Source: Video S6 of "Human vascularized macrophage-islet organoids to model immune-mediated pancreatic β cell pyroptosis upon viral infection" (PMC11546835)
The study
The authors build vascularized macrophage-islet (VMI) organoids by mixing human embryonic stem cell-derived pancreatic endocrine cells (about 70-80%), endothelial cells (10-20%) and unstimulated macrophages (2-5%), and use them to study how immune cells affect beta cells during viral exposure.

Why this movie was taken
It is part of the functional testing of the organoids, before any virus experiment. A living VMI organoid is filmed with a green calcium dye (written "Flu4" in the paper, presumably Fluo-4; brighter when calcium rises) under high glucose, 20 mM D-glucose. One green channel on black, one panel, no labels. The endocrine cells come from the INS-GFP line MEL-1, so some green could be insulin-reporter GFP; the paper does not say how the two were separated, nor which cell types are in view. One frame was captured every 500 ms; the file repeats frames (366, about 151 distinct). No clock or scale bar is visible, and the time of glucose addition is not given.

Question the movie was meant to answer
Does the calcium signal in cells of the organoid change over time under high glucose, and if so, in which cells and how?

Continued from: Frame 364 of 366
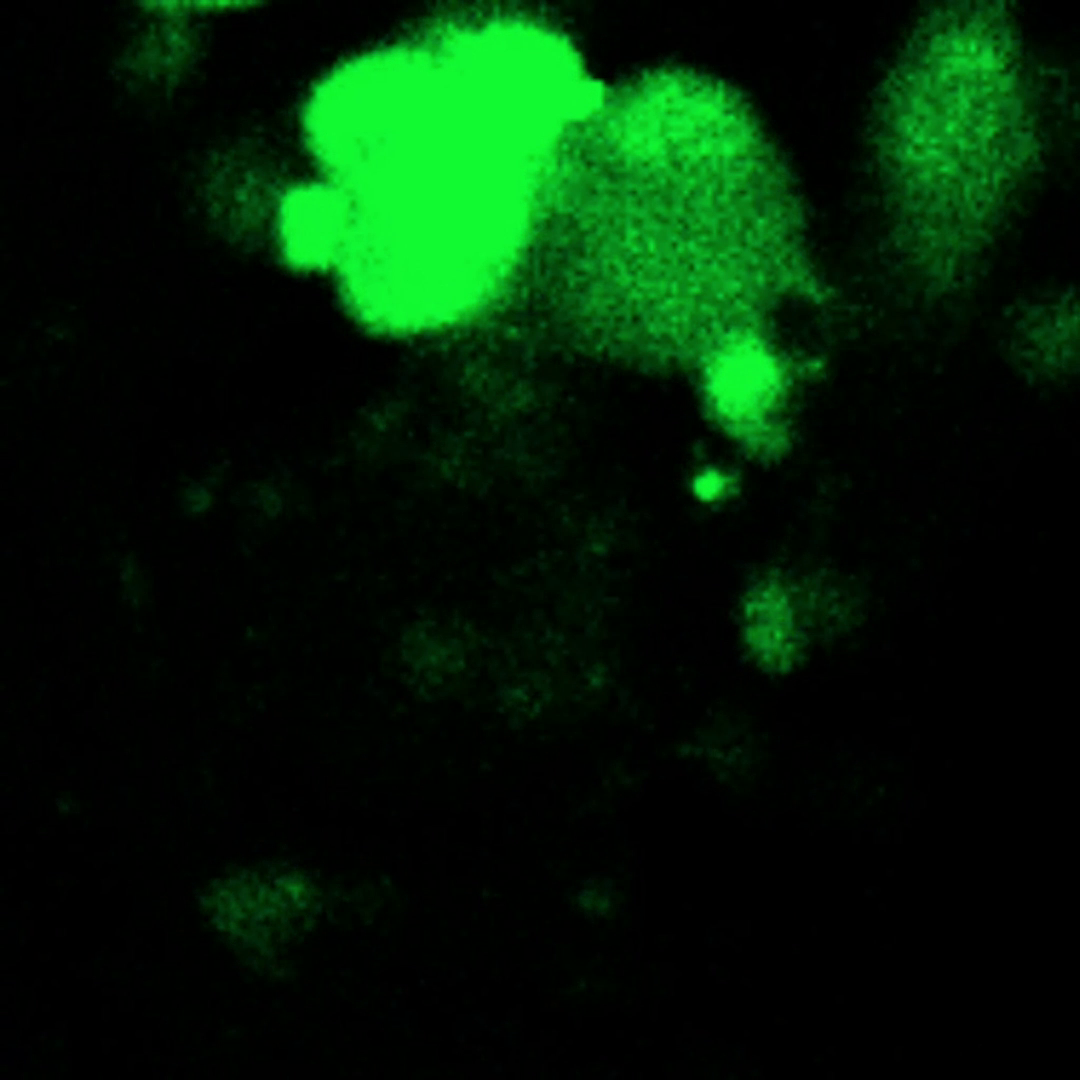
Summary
Beta cells can turn glucose metabolism into electrical activity and calcium entry, which triggers insulin release, but this movie tests only the calcium step and cell identities are unknown. The file shows 61 distinct images, six frames each; at one image per 0.5 s it spans about 30 s. For the first 6 s, only a faint flicker in a broad dim area is seen. Then one cell, or a tightly joined group, beneath the saturated cluster fires five full calcium pulses, rising near 6.5, 10.5, 14.5, 17.5 and 24 s, plus a weak event near 20 s. Each rises within 0.5 s, falls quickly and returns near the same low level, so clearance probably keeps pace. The first lasts about 3.5 s and later ones about 1.5-2 s. In mouse islets, fast oscillations attributed to electrical bursts last about 2-15 s (PMC8021717), so bursts of voltage-gated calcium entry would fit; repeated ER release is not excluded. A wider dim body around the unit brightens briefly just after the fifth pulse. The rounded body shows no clear matching pulse, and the cluster cannot report a rise. The unit is at rest for about the last 4 s.

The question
The movie answers it partly. Calcium signal does change over time under high glucose: one local unit pulses repeatedly and reversibly. The full rises are seen at frames 79, 127, 175, 211 and 289, the weak event at frame 241, and recoveries at frames 109, 145, 193, 223 and 301. The wider body flickers at frames 7-18 and 307. Such speed, with return to the same place and floor, excludes INS-GFP accumulation and makes focus drift unlikely for the pulses. The rounded body and elongated cell show no clear matching transients; the slight brightening of the rounded body's near side could be scattered light. The movie cannot say whether the unit is endocrine, endothelial or macrophage, nor whether glucose drives it, because there is no low-glucose period or identity marker. Saturation also hides peak sizes and any rises in the cluster.

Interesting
1. *Irregular firing with a weak event.* Full pulses come about 3-6.5 s apart. The weak event falls inside the longest gap, and the next full pulse follows it by 4 s, like the first two gaps. It could be an aborted firing that restarts recovery. The timing is sure to about 0.5 s if each distinct image is one captured frame; the mechanism is a guess. Longer, unsaturated recordings with a calcium-channel blocker, diazoxide or ER-store depletion would test it.

2. *A second, wider body around the pulsing unit.* The dim area beyond the unit's border brightens by about half at 0.5-1 s, with no pulse, and about threefold near 25.5 s, as the fifth pulse fades. It may be an overlapping cell responding late or acting on its own, or the edge of the same cell. The brightening is fairly sure; the cell number and any coupling are not. A membrane marker, post-recording staining for insulin, CD31 and CD68, and a gap-junction or ATP-receptor blocker would help.

3. *Slow opposite drifts in neighbours.* The elongated dim cell is brighter at frame 364 than at frame 1, while the rounded body's cap has dimmed by about 15%. Gradual calcium changes are possible, but a faint body also emerging beside the cluster makes focal drift at least as likely. Confidence is low; a ratiometric dye with z-stacks would separate them.

